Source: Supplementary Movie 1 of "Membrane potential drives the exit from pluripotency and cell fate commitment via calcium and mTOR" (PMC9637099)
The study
The authors change the membrane voltage of Xenopus tropicalis (frog) embryos, for example by depleting the potassium channel gene kcnh6 with a morpholino (MO), and test what this does to calcium, gastrulation and cell fate.

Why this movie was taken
It is the control recording, to be compared with a kcnh6 MO embryo (Supplementary Movie 2). At the one-cell stage the embryo was injected with mRNA for the calcium indicator GCaMP6 (green, brighter when calcium rises), mRNA for mCherry (a reference for the ratio measurement; no red is visible in the frames shown) and a scrambled control MO. The live embryo, at stage 10 (onset of gastrulation), is seen at its animal pole, the prospective ectoderm, mounted in methylcellulose. Single panel, confocal microscope, 20x objective, 1 frame per second for 20 s (20 frames). No clock or scale bar is visible in the frames shown, and the scale is not stated.

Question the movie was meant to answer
In a control embryo, does the calcium signal in animal pole cells change over 20 s, and if so, where and how?

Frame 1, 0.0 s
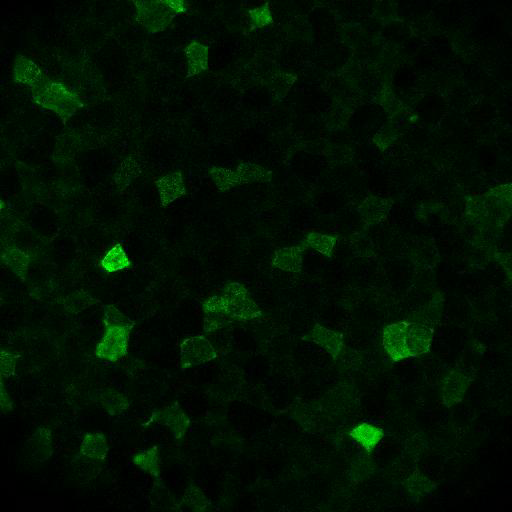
The animal cap at the onset of gastrulation is a sheet of tightly joined, still-dividing prospective ectoderm cells that will spread by epiboly while deciding between epidermal and neural fates. In cells generally, cytosolic calcium is kept low by pumps and rises when channels in the plasma membrane or the ER open. Membrane voltage can govern this by setting the driving force for calcium entry and by gating voltage-sensitive channels. Potassium channels such as Kcnh6 normally help hold the membrane negative, and this control embryo, with Kcnh6 intact, sets the baseline for the depleted one.

At this first moment the GCaMP6 signal is strongly mosaic. A few scattered cells glow throughout their cytoplasm, several others are intermediate, and most are nearly dark. Brightness stops sharply at shared borders, as between the two touching cells of unequal signal, so whatever sets it differs cell by cell and is not evenly shared with neighbours. One dim cell is brighter along its edge, perhaps from calcium near the membrane, or simply from where the indicator lies.

Bright cells may have elevated calcium, but they may also have inherited more injected mRNA, or lie better in focus. One frame without the mCherry reference cannot separate these; a rise or fall within seconds would point to calcium.

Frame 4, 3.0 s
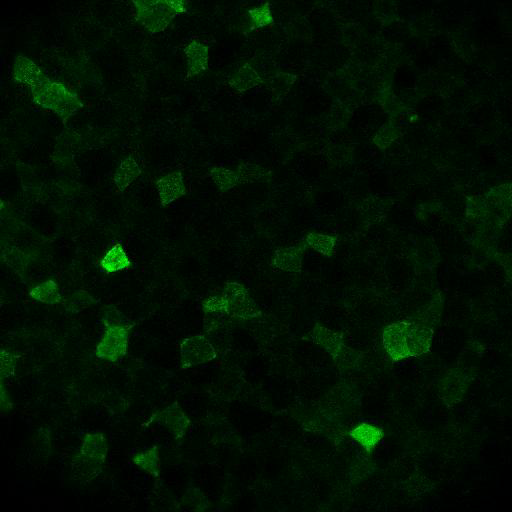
Individual ectoderm cells are starting and ending calcium transients independently of one another. Three cells that were dark or faint at the start brighten over these 3 s. The clearest, below and to one side of the brightest cell, begins to glow at 1 s and fills by 3 s, while the dim cell beside it hardly changes. Meanwhile several intermediate cells fade gradually, probably as pumps return calcium to the ER or out of the cell.

Indicator content cannot change this fast, and a focus shift should not brighten some cells while others fade and their neighbours hold steady. So part of the mosaic is calcium activity. The brightest cells stay almost constant, so either sustained calcium or more indicator could still explain them.

No rise visibly spreads to a neighbour, which argues against a travelling wave so far. Whether calcium enters from outside or leaves the ER cannot be told here. The edge-bright cell keeps its rim, leaving that question open.

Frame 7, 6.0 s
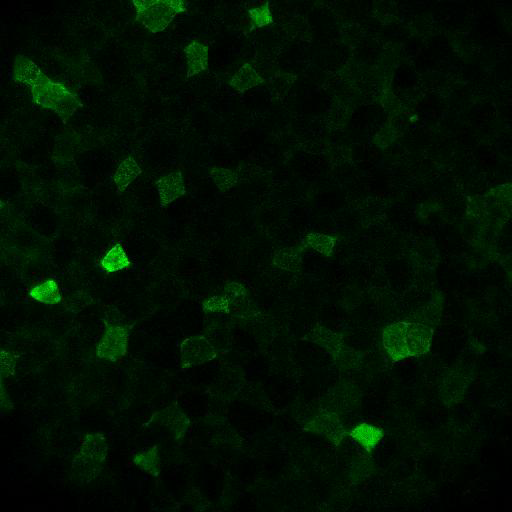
The ectoderm cell that began its transient at 1 s is still accumulating cytosolic calcium. It brightens steadily until it nearly matches the brightest cells at 6 s, while the dim cell beside it fades. A climb of about 5 s is long compared with GCaMP6's usual response time, so it probably reflects continuing entry or release that outpaces the pumps, rather than one brief channel opening.

This cell also shows that a nearly dark cell can hold enough indicator to shine strongly. Darkness therefore need not mean little mRNA, and sustained high calcium becomes more plausible for the steady bright cells, though not proven.

Elsewhere, a faint cell touching one of those bright cells gains some signal, but its neighbour was bright from the start, so this single rise is weak evidence for cell-to-cell spread. Several intermediate cells keep dimming, including one of a touching pair whose partner holds its signal better, which suggests that calcium clearance also runs cell by cell. The edge-bright cell dims slightly at its rim and in its interior together, so its calcium is probably falling as a whole.

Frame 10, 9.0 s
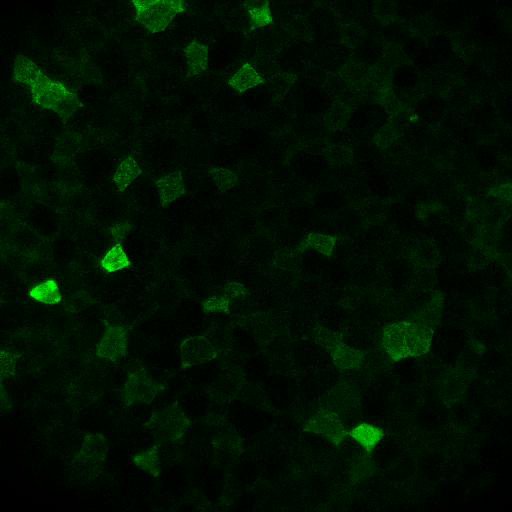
New transients keep starting in ectoderm cells at separate places in the sheet, so the cap generates calcium activity continually. A previously dark cell appears at 8 s as a glow along one side, and by 9 s most of its star-shaped outline is lit. This suggests that calcium entered or was released locally and then spread through the cytoplasm, perhaps aided by calcium-induced release. Far from it, an intermediate cell that was already visible climbs gradually over the 3 s, so onset speeds differ between cells.

Two other rises, both visible by 7 s, occur beside active cells. One cell touches a very bright neighbour, and the other brightens as its neighbour dims. Messengers passing through gap junctions could link such pairs, but most neighbours of bright cells stay dark and nothing travels farther, so coincidence remains possible.

Several dimmer cells keep fading, while the brightest nearly hold their level, so entry or release there may still balance removal. The edge-bright cell continues to dim, its rim and interior in proportion.

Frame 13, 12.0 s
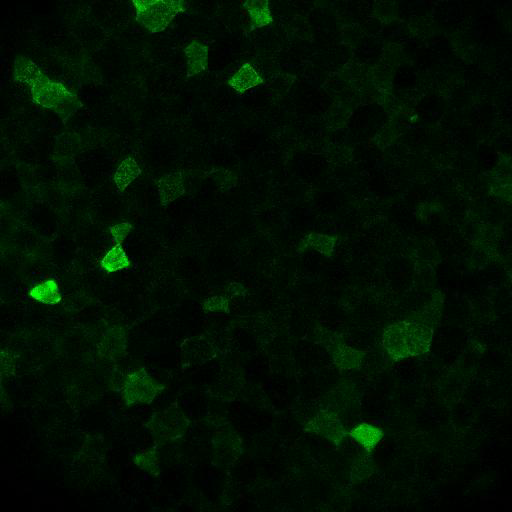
Two ectoderm cells that began rising earlier are still building up calcium, each at its own pace. The star-shaped cell climbs steadily each second and is clearly lit by 12 s, and the small cell touching a very bright one gains more than half again. Near the star-shaped cell, but not touching it in this plane, a cell that was strongly lit at the start keeps fading and has lost about two thirds of its signal.

Activity now also appears in dark cells bordering that fading cell. From 11 s two of them brighten faintly on different sides of it, and one of these also lies on the flank of the star-shaped cell. Opposite trends across shared borders suggest that calcium itself is not freely shared. A relay, in which an active cell triggers its neighbours, becomes possible, but other neighbours stay dark and chance is not excluded.

The edge-bright cell loses about half its starting signal, its rim and interior falling in nearly the same proportion. A fixed uneven distribution of indicator, with calcium dropping throughout the cell, would predict this, so the rim is no evidence for a separate calcium pool near the membrane.

Several intermediate cells continue to fade much faster than the brightest ones, which lose only a few percent. Bleaching alone should affect them alike, so clearance by pumps remains the more likely cause.

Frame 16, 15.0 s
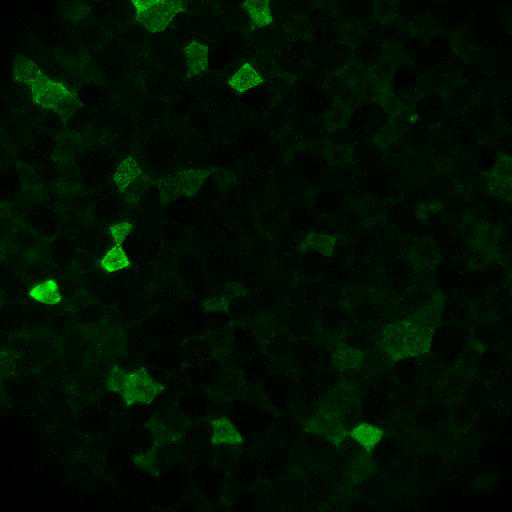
The cap starts further transients, and several arise beside cells that are already active. The star-shaped cell's long climb slows, while the cell on its flank, which began to brighten at 11 s, doubles again and is clearly filled by 15 s. A delayed rise in one neighbour fits a short relay, perhaps by IP3 through gap junctions or by a secreted signal such as ATP, but most of its other neighbours stay dim, so chance remains possible.

A triangular cell switches on between two fading cells by 13 s and stays dim. Elsewhere a trapezoid-shaped cell with only faint neighbours begins to light at 14 s and shows its whole outline by 15 s. It gains signal about as fast as the early riser did in its steepest seconds, so activity can also begin without a bright neighbour.

A large intermediate patch is really two touching cells, and they clear calcium at different speeds: the one that was brighter at the start fades quickly and is now the dimmer of the two, while its partner drops only slowly. One of the brightest cells also loses about a sixth of its signal in these 3 s, much more than in the preceding seconds, so it is not permanently bright. The edge-bright cell has almost lost both its rim and its interior signal.

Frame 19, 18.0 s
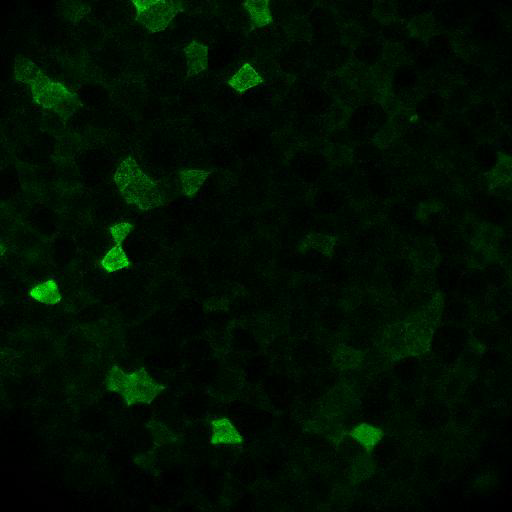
A small group of adjoining ectoderm cells now shows the clearest candidate for a local relay. A dim middle cell goes on losing the calcium signal it has been losing for some 10 s. The triangular cell on one side, lit since 13 s, keeps brightening, and a cell on the other side, just visible at 15 s, fills by 17 to 18 s. This late cell also touches another cell that has been lit for many seconds, so it has two possible triggers. Staggered rises and falls in adjacent cells fit a messenger such as IP3 or ATP more easily than free sharing of calcium, though independent timing cannot be excluded.

The flank cell of the star-shaped cell climbs until it matches it, without the star-shaped cell losing signal. The trapezoid-shaped cell also brightens strongly with no bright neighbour, so some activity probably starts within the cell itself.

In the touching pair, the faster cell drops close to background while its partner remains visible, and several fainter cells also fade, probably by pumping. The brightest cells decline slowly, one of them now about a third below its starting level, so their calcium or their indicator signal is not quite constant. Even with these local sequences, no wave crosses the cap.

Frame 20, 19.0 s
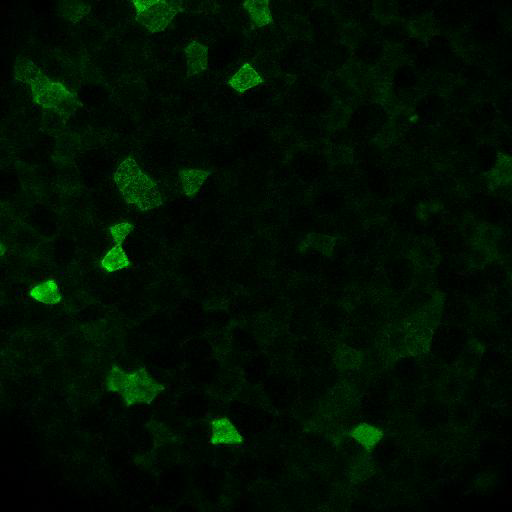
The cap keeps its pattern in this last second, with earlier rises still under way in single cells. In the possible relay group, the most recently lit cell gains further signal and the triangular cell slightly less, while the dim middle cell between them sinks only a little more toward background. That sharp difference across shared borders again argues against free sharing of calcium, but it adds no new step to the proposed relay. The trapezoid-shaped cell also still climbs, so its calcium entry or release continues to outpace removal about 5 s after it began. The star-shaped pair holds its level and the brightest cells fall only slightly.

Over the whole recording, calcium in this control ectoderm does change within 20 s, in scattered single cells and a few neighbouring pairs, with rises lasting seconds, varied decays and no wave across the sheet. Whether Kcnh6-dependent voltage shapes this activity, and whether calcium comes from outside or from the ER, cannot be judged here. The kcnh6 MO embryo can test the first, ideally using the mCherry ratio, since the steady bright cells may still partly reflect indicator content.

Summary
The animal cap is an epithelial sheet of prospective ectoderm whose cells keep cytosolic calcium low and raise it when entry or release outpaces removal. GCaMP6 shows cells doing this mostly on separate schedules. At 0 s many scattered cells were lit. One began rising at 1 s, was nearly as bright as the brightest by 6 s, peaked near 10 s and was still high at 19 s. A diamond-shaped cell, dark at 0 s, was dim at 6 s and bright from 12 s. A strongly lit cell lost two thirds of its signal by 12 s. A star-shaped cell near it lit from 8 s, and the star's flank cell followed from 11 s. From 13 to 19 s, two cells flanking another fading cell brightened in turn. In a touching pair, the brighter cell faded faster until it was dimmer than its partner. No wave crossed the sheet. Pumps probably drive the falls, but the calcium source is unknown, and nothing here tests how Kcnh6 or voltage contributes. In other work on X. laevis, spontaneous calcium transients in the anterior dorsal ectoderm were associated with functional voltage-operated L-type channels (PMC6831629).

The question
Yes, calcium changes within 20 s. Rises and falls occur in scattered whole cells and a few adjacent groups, with no sheet-wide wave. Comparing 0, 6 and 12 s shows new cells lighting while others fade; 15 and 19 s show the neighbour sequences. Opposite changes at the same time, in cells whose outlines stay fixed, rule out a uniform focus or bleaching effect.

The movie answers whether, where and how clearly for these cells, but only partly in quantity. Without the mCherry ratio, steady bright cells may partly reflect indicator content, and many transients outlast the recording. One embryo cannot show voltage dependence.

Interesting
1. Some cells light beside cells already active or fading (11 s beside the star-shaped cell and the fading cell near it; 13 and 15 s in the other group). This could mean a short relay by IP3 or ATP. Confidence is low: about 9 of 15 clear rises began against a lit cell, but roughly 4 to 7 would be expected from cell packing alone, and neighbouring sisters may share indicator. Test by comparing neighbour timing with shuffled positions in longer movies, then blocking gap junctions or purinergic receptors.

2. Some rises persist: the cell that began at 1 s is only about a fifth below its peak at 19 s. Sustained entry or slow removal could hold it there. I am confident of the duration, not the cause. Test with longer ratio imaging, external calcium removal and SERCA inhibition.

3. More cells fade than light up, about three for every two, and the area of at least moderately lit tissue falls by about a third, although the brightest area ends slightly larger and mean signal drops only 7%. Activity may have been raised by mounting or the first illumination and then settled; some bleaching could add to this, as the cells brightest at the start lose about 20 to 40%. The kcnh6 MO recording also fades overall, so a shared imaging cause is possible. Confidence is low. Test with lower laser power, a dark pause and the mCherry ratio.

